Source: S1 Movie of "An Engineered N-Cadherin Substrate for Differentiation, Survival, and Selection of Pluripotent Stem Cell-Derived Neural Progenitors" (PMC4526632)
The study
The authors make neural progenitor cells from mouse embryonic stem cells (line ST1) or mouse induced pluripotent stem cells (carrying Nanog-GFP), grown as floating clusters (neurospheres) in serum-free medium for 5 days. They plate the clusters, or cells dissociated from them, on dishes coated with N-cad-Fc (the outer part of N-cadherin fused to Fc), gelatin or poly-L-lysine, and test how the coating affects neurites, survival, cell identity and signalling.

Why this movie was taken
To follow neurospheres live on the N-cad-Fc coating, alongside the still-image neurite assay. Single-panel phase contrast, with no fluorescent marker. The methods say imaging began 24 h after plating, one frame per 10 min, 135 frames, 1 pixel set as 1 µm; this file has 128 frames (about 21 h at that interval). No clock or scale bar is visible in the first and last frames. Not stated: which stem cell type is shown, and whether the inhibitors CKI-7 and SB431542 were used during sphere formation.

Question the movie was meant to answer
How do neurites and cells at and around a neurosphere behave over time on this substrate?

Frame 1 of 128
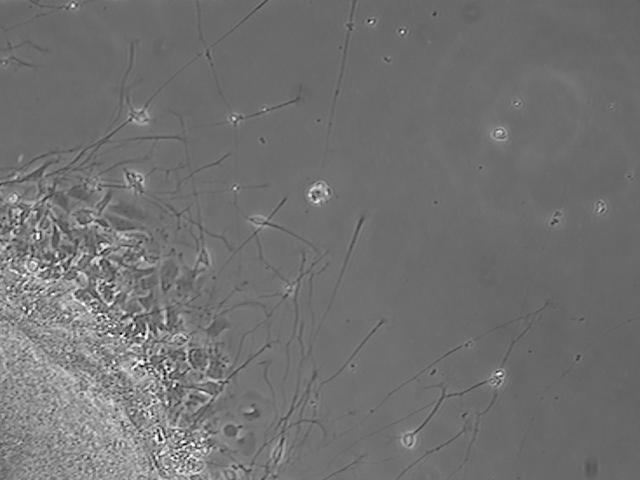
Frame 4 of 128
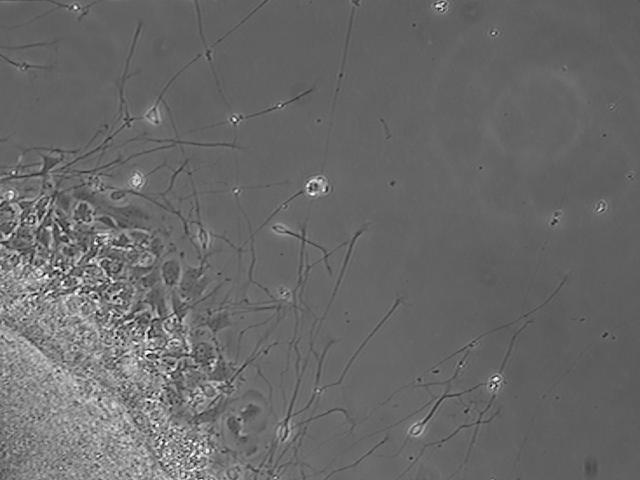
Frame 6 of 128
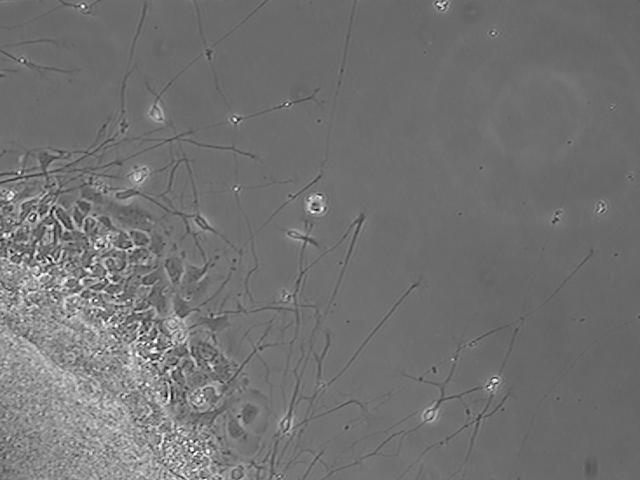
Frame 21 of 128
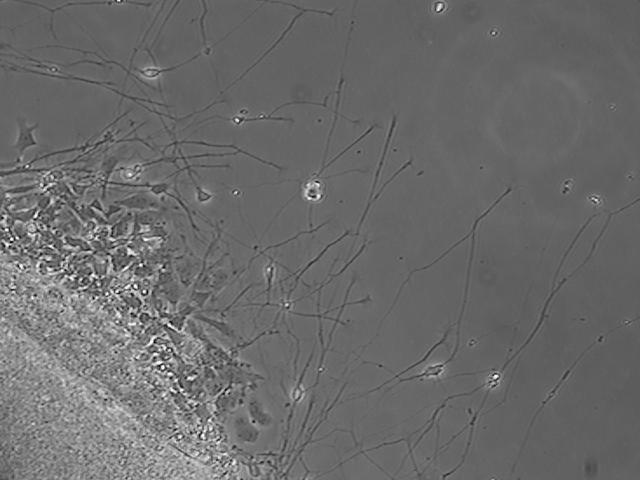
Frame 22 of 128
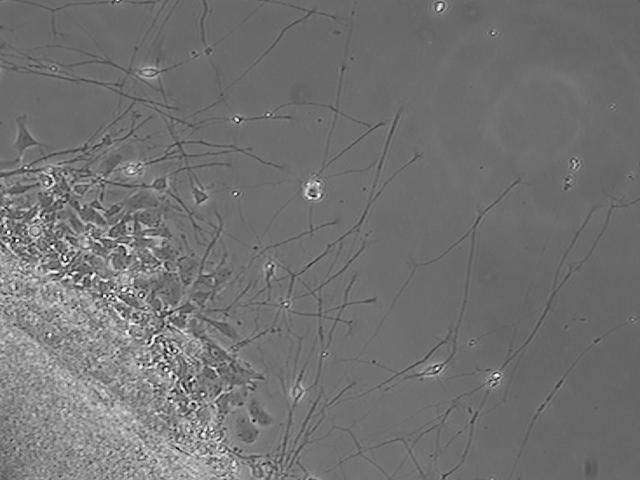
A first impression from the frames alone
The layered, granular zone advances over ground first held by a resolved single-cell apron. SEEN: in the fixed close-up, most of the territory at frame 1 holds individually outlined flat cells, but by frames 66-128 the same ground is granular and only its outer corner still shows separate cells. The resolved apron therefore behaves as a band travelling outward, with the granular zone following. This qualifies my notes and summary, which stressed spread cells appearing where the sphere had been granular. ESTABLISHED: in phase contrast, overlapping thick cell layers look granular and lose single-cell outlines. INFERENCE: the sphere may slump outward over its own apron, or apron cells may multiply and pile up behind a thin moving front, so spreading is not simple thinning to a monolayer. Focus drift is an alternative, but distal neurites stay sharp.

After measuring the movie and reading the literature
Dense neurosphere zone advances behind its moving apron
Over about 21 hours the dense, granular-looking rim of one neurosphere moves roughly 90 pixels outward onto ground where single flat cells were visible at first, mostly because the whole outgrowth moves outward, with only the innermost part of the single-cell belt being taken over by the dense zone.

What cannot be tested comes first: there is no z-stack, no division marker, no control coating and no second movie. Layer number, the source of the extra cells and any role of N-cadherin stay open.

The observation holds in this one field. At frame 1 a belt of outlined flat cells lies outside the granular rim. By the end much of that ground is granular and outlined cells lie farther out. The border advances on 4 of 4 radial lines, by 88-96 px at 0.78-0.86 px per frame, and changing the threshold does not remove this. At the stated scale that is about 5 µm per hour. An inner ridge moves only 34-59 px, so the granular zone widens. The spectra of fixed boxes are less clean: they move toward finer grain and then partly return.

Simple artefacts are unlikely. Distal texture shows almost no stage drift. Blurring frame 1 makes texture coarser, the reverse of the change, and sharp apron cells sit beside granular ground in late frames, although Gaussian blur only approximates defocus.

The interpretation is partly supported. I measured how fast the material itself moves, with a method that recovered known shifts. Material 40-100 px ahead of the border moves at 0.84-0.91 px per frame, about as fast as the border. Material at the border is slower, 0.54-0.66. Points carried by the mean flow from frame 1 are overtaken in 7 of 32 cases: all four started 10 px ahead, two of four at 20 px, one of four at 30 px, none of 20 at 40 px or more. Material at the border moves 50-82 px while the border moves about 90. So most of the advance is the whole outgrowth moving outward, and a smaller part is the dense zone taking over the inner apron. The first reader's slumping or piling up could explain only that smaller part, and the two cannot be separated. Two flat cells were squeezed into strips and displaced ahead of the edge. The earlier single tracks were mixed: 27 of 49 far tracks were slower than the border.

The paper uses the movie to confirm neurites, reports peripheral proliferation and a monolayer at day 20, and shows the zones in a still, Fig 1B. All six figures were viewed; none shows border motion. The nearest opened work describes spreading cancer spheroids with a cap, foot and precursor film. This is the same kind of behaviour in a neurosphere: sound but ordinary.

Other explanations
1. Slumping of the dense zone over a stationary apron: as stated, about 7%. Against: apron moves outward. A limited overriding of the inner 10-30 px is compatible with 7 of 32 points overtaken. 2. Apron cells multiplying and piling up in place as the main cause: about 13%. For: border outruns local material, and the paper reports peripheral proliferation. Against as main cause: material at the border still moves 50-82 px. Overriding and piling up cannot be told apart here; divisions were not counted. 3. Whole sphere creeping toward this side: about 5% as main cause, likely a contributor; the ridge moves 34-59 px, and only one side is visible. 4. Focus drift: about 4%. Against: Gaussian blur of frame 1 raises the coarse share (box A 0.49 to 0.68-0.99), opposite to the change, and sharp apron cells sit beside granular ground in the same late frames; distal sharpness does not fall. Caveat: Gaussian blur only approximates phase-contrast defocus. 5. Stage drift: about 1%.

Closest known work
Nearest: PMC12442610 (opened, passages only): breast cancer spheroids spread as a spherical cap, a foot and a precursor film, and controls reach a monolayer only after a much longer time. Same: thick part spreading behind a thin edge. Differs: cancer cells, other substrate, spheroid profile and contact angle measured. PMC5691206 (opened, passages): S180 aggregates on fibronectin spread by a precursor monolayer fed from the aggregate, with contact radius treated as nearly equal to the starting radius. Same: aggregate feeding a film. Differs: here the dense border itself advances. PMC8340405 (opened, passages): neurosphere spreading area over days, no internal border tracked. PMC2951355 (opened, passages): live human progenitors, about lineage. Left as new: the system (neurosphere on N-cadherin-Fc) and the measured border and material speeds in one sphere.

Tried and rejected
Sensor mark as drift reference (fixed to the camera). Fine/mid ratio as border marker (noisy). Single-patch matching near the border (only 19-42 of 508 patches kept at 0-48 px) and long chain tracks (2 survive at 20-50 px, 0 at 50-80): replaced by ensemble correlation with a known-shift control. My first reading, that the apron simply leaves before the dense zone arrives, was narrowed because 7 of 32 flow-carried points are overtaken. Debris sharpness as focus gauge (objects leave their boxes).

